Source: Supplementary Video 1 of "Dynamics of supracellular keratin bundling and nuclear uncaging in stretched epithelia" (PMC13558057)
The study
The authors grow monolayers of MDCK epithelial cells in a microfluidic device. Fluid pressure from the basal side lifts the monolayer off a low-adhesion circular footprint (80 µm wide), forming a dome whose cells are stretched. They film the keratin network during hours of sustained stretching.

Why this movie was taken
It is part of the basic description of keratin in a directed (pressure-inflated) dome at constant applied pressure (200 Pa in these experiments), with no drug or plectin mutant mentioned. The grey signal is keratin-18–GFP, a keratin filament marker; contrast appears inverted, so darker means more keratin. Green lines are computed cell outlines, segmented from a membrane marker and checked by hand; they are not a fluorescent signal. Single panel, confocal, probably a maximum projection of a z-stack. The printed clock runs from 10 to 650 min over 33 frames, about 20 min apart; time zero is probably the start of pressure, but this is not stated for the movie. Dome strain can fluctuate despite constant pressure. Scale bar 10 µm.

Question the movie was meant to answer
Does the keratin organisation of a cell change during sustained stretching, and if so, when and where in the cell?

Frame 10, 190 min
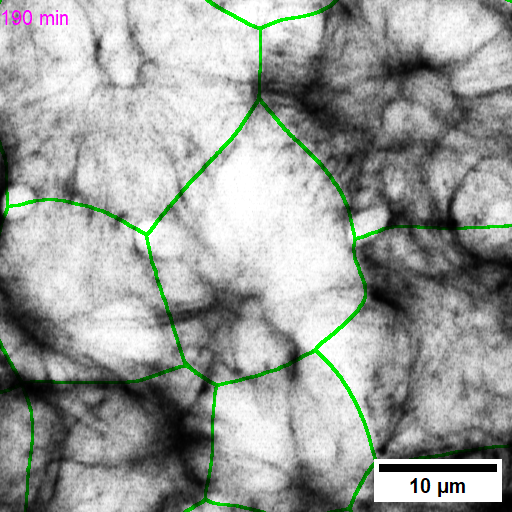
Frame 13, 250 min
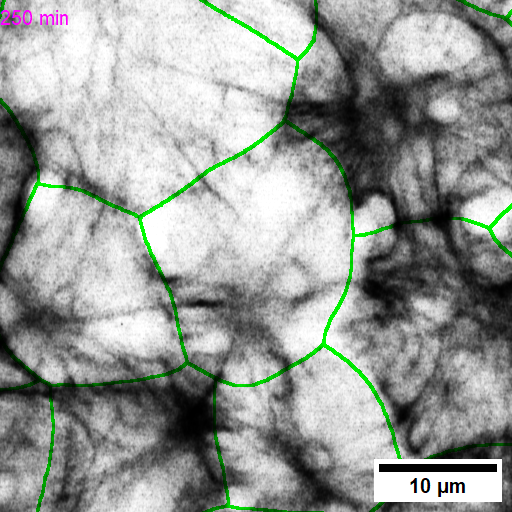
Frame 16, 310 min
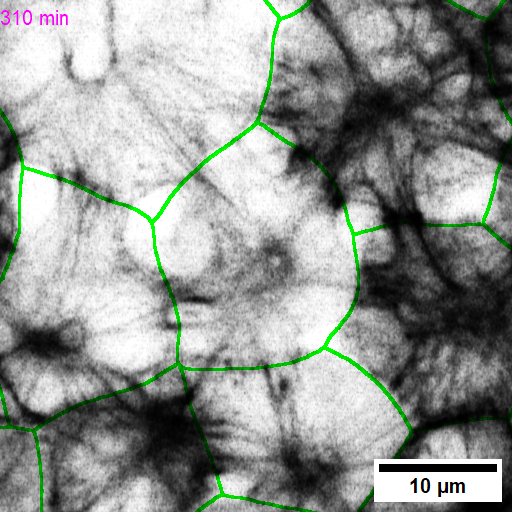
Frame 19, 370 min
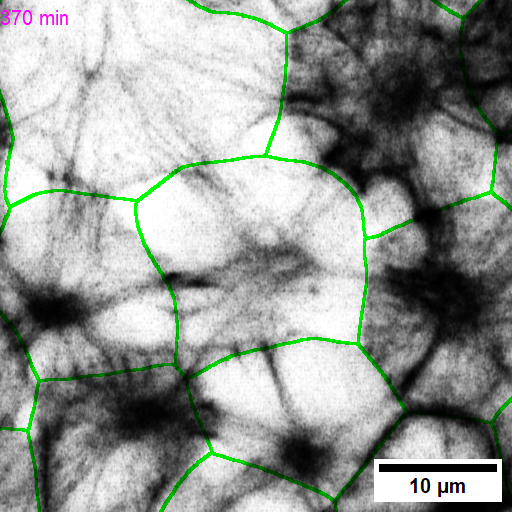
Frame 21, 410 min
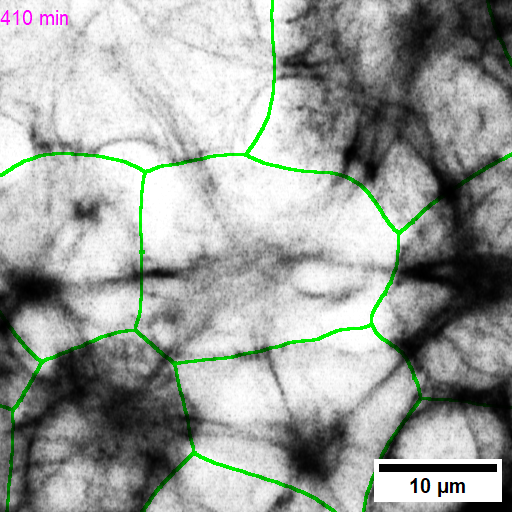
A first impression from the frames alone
Keratin empties from three-cell corners as it gathers into mid-cell hubs with mid-border arms. Seen: pale pockets with smooth, often rounded inner edges appear at several corners from about 210 min and enlarge. The central cell's upper-left pocket becomes a large oval by 510-530 min. Some corners clear in more than one cell, and the surviving arms mostly reach the borders between corners. Inference: zipping of filaments held at mid-border anchors into a few arms would leave corners bare, making this a change of network topology and not only thicker bundles. Several pockets can exist in one cell, so a nucleus cannot explain all of them, although the largest is near nuclear size. The pockets could mark corners that carry load by actomyosin alone.

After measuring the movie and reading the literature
Stretched cells' corners lose keratin before stars form
As stretched kidney cells gather their keratin into star-shaped bundles, many of the corners where three cells meet empty of keratin, which the paper already reports and measures as the first step of the change.

These movies cannot test why the corners empty: they carry no nuclear, cytosol, actin or desmosome signal and no force measurement. What they show is where keratin goes.

The first reader saw corners where three cells meet turn pale while keratin gathers into a hub with arms reaching mid-border. That holds for the central cell. Its clearly pale corners rise from 4 of 50 corner-frames early to 21 of 46, 27 of 51 and 18 of 33 later. So about half its corners are bare at a time, and its lower-left corner stays filled in most frames shown. Ranked within the cell, corners go from slightly darker than the rest of the border (+0.09) to paler (-0.16, then -0.21), turning at 230-270 min as mid-borders darken. This is redistribution, since saturation is steady and the cell does not grow. At the upper-left junction the pale zone grows from about 5 µm² at 190-210 min to about 110 µm² at 510-530 min over three cells, depending on threshold. It disappears for one frame when an arm lies on the vertex.

In the wider Video 4 of the same dome, 4 of 5 tracked cells lose keratin at corners, following the authors' bundling colour; the fifth hardly changes although its colour shifts. Pooled neighbours in Video 1 show little trend. None of this is an independent experiment, and the claim goes no wider than these few cells. The simulation also leaves corners bare.

The best explanation is the star-bundling transition, in which filaments shift along the border to its middle and bundle. Mobile anchors are a rule of the paper's model, not something seen. A nucleus may overlie one late pocket, as nuclei leave the cage, but a small opening centred on a junction and shared between cells fits a nucleus poorly. Vacuoles or thin cytoplasm are not excluded.

The nearest paper opened is the source itself. It says in its abstract that the transition begins with depletion at tricellular junctions, measures zones of 43±15 µm² within 4.5±2.3 h, plots 13 cells in Fig. 2f,g, and gives the delay to bundling in Extended Data Fig. 5a. Video 2 shows this junction, and Supplementary Fig. 1 draws the topology change. I read the main figures by caption only; the images were not available.

Only the idea that emptied corners bear load by actomyosin alone is left, and it is untested. The finding is real and already reported, so it scores low.

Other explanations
1. Nucleus under the largest pocket. Against: it starts at a few µm² on a vertex and is shared between cells. For: nuclei leave the keratin cage as bundling proceeds. No DNA label. 10% for the origin, 25% for a part in the late large oval.
2. Vacuole or locally thin cytoplasm. For: smooth rounded edges. Against: coupled to mid-border gain. No cytosol label; cannot be excluded. 10%.
3. Scaling, bleaching or focus. Against: within-cell ranks change sign, saturation steady. 3%.
4. General keratin loss or cell growth. Against: cell area 255 µm² at frame 10, 233 at frame 27, and edges gain. 3%.
5. Vertex sliding over a fixed keratin pattern. For: at 390-430 min an arm lies on, then beside, the vertex. Against: steady widening around the vertex before that. 10% as main cause.

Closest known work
PMC13558057 (source, opened): nearest; same cell, junction and claim, with 13-cell measurements, a model, a plectin mutant and latrunculin. Left as new: nothing that the movie establishes; only the untested idea that corners bear load by actomyosin alone.
Its ref. 35 (theory of entangled filaments on mobile desmosomes forming a knot): not found or opened, known only through the source.
PMC9577410 (opened at keyword passages only): actomyosin tension regulates desmosome turnover in HaCaT and MDCK; no corner depletion in those passages.
PMC7924876 (not opened, abstract opening only): actin or tubulin inhibition retracts keratin and forms radial bundles in HaCaT; not vertex emptying under stretch.
PMC10329037 (not opened, abstract opening only): stress in curved epithelia of designed shape; not keratin.

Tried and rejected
First segmentation by plain labels leaked through dark outline pixels; replaced by watershed with border merging. Pooled Video 1 neighbours gave little trend, so they do not support generality. Absolute pale area leaked into the left cell at 70 min. 3 of 8 tracks in Video 4 were too short (2-3 frames) to use. Searches for an independent account of vertex depletion found only the source.

